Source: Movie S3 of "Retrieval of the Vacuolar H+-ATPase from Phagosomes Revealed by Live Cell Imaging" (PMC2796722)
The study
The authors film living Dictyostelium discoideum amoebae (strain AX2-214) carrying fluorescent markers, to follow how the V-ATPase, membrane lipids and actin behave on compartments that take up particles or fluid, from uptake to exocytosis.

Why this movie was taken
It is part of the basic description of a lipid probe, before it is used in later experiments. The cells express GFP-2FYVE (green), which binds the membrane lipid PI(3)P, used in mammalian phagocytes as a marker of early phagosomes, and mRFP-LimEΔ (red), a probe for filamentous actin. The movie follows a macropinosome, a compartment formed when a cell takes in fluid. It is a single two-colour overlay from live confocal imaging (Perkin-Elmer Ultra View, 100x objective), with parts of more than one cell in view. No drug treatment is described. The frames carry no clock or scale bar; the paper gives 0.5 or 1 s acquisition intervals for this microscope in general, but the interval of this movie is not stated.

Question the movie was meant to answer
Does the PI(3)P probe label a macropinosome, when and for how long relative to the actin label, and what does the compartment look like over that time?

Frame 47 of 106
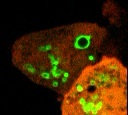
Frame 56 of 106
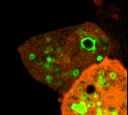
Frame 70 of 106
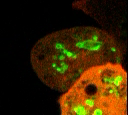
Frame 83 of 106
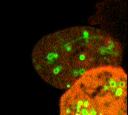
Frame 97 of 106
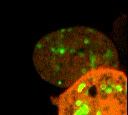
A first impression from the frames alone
A stable spherical macropinosome abruptly becomes a slack, elongated PI(3)P membrane before losing the lipid. Seen: the ring stays similar in size from about frame 30 to 61. It is a teardrop by 64, a spindle with its lumen mostly covered by label at 67-70, folded at 73-76 and a cell-spanning band at 79, with GFP-2FYVE throughout and no LimEΔ coat. Known: Dictyostelium macropinosomes tubulate and shrink during their PI(3)P stage. Inference: a delayed switch, such as water efflux making the membrane slack, may let motors deform the whole sac rather than pull small tubules. The long plateau followed by sudden collapse is the part worth explaining.

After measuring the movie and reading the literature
Round drinking vacuole suddenly goes limp and stretches
In one soil amoeba, a freshly swallowed bubble of fluid stayed round for about a minute while small vesicles gathered on it, then within roughly ten seconds went limp and stretched into ribbons and tubes; the original paper already describes this change of shape.

What cannot be tested comes first: one plane, no fluid dye, no microtubule label and no drug, so cause and volume are open.

The reader's observation holds for the one macropinosome followed from uptake (1 of 1). After actin leaves it rounds up and keeps its size for a little over a minute, about 1.6 µm across at the scale inferred from Figure 2A. A two-slope fit places the break at frame 60-62, from -0.11 to -5.18 px2 of lumen per frame, far better than a straight line. The dark lumen is nearly gone by 67, about 12 s later at an inferred 2 s per frame. Folds, tubes and a long band follow. Identity is continuous to about frame 79; the neighbour shows no focus change.

Three results qualify it. The plateau is not perfect: the lumen shrinks by about 10%, though the mid-line area does not. The change is preceded: buds and docked vesicles appear from 44-47, some 30 s earlier. And the sac body keeps most of its outline at first, 84-110 px2 in frames 62-70 against 99-110 before, while interior brightness relative to the rim rises from about 0.22 to 0.64. This looks like flattening or folding, or partly tilt, rather than simple shrinkage.

Other movies support the shape change but not its details. In S13 a round PI(3)P compartment also becomes slack and stringy, in a cell that is elongated and migrating, so cell rounding is not required. Yet there the lumen stays dark and the change takes about 25 frames. A second S13 ring shrank while round. In S4 a bacterial phagosome swelled round instead. So slackening is seen in 2 cells; the fast onset and lumen filling in 1 of those 2.

The best account is ordinary maturation: surface-to-volume ratio rises, by water loss, fusion or both, and the slack sac is drawn out, perhaps by motors. A delayed efflux switch is possible but unshown.

The source paper reports the event: 'from round to amorphous to elongated to fragmented', and Figure 2A prints this compartment as sphere, spindle and band. Figure 11B even shows the S13 compartment change, uncommented. Volume loss of Dictyostelium macropinosomes is published, as is relief of tension by ion efflux before tubulation in macrophages. What remains is a kinetic detail from one case. It is a good illustration of a known stage, not a finding.

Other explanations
1. Membrane addition by docked PI(3)P vesicles as main driver. For: docking from 44, rising regional GFP. Against: region includes unfused vesicles, ring peak brightness falls, fusion adds volume too. About 0.3; overlaps the best explanation.
2. Plane change or another endosome entering. For: single plane, interior label rises, and this rise did not repeat in S13, so tilt of the sac could contribute to the S3 look. Against: frame-by-frame continuity and no focus change in neighbour; authors track the same object. About 0.05 for a different object in 62-79; about 0.2 that tilt exaggerates the speed.
3. Squeezing by cell rounding. For: segmented cell area falls from 4975 (frame 49) to 3959 px2 (61) just before onset. Against: S13 cell stays elongated. About 0.1.
4. Phototoxicity. S3 cell stops ruffling late; S13 cell stays motile. About 0.05-0.1.
5. Actin pulling. Diffuse red patch at about 50-55, no coat at 62-80. About 0.1.

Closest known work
Nearest: PMC2796722 (opened in passages, Figs 2 and 11 viewed): same object and same shape sequence. What is left: only its kinetics (break at frame 60-62, outline kept while lumen fills, docking before), from one case.
PMC13143211 (opened in passages): Dictyostelium macropinosomes lose about half their volume within 5 min, less without PIKfyve, and early ones fuse together. Population size, not whole-sac deformation.
PMC10309190 (opened in passages): they transiently enlarge, then shrink and concentrate content; no abrupt shape change found in passages read.
PMC9203271, PMC9630563 (opened in passages): macrophage macropinosomes shrink by Na+/Cl- efflux, relieving tension and allowing crenation and tubulation. This is the proposed mechanism in another cell type.
PMC8980073 (queried, no match for shape terms; abstract): Rab5-to-Rab7 conversion by macropinosome fusion.
PMC8325962 (abstract only): JIP4 tubules on PI(3)P macropinosomes.

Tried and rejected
First lumen tracker crashed, replaced in a check. Lumen area alone suggested full collapse by 67; the watershed outline showed the body largely retained, so lumen disappearance is not by itself volume loss. Flattening as a general step was tested on S13 and not supported: lumen stayed dark. The largest-component label sum merges with neighbouring vesicles and is not used as sac membrane. Volume was not computed: one plane cannot tell a flat sac from a spindle. Odd/even frame differences (8.5 vs 9.7) hint at slightly uneven frame spacing. S13 tracking after about frame 140 jumps between objects and was discarded; S13 hole values at 61 and after 73 are noisy because the sac is subdivided by folds.

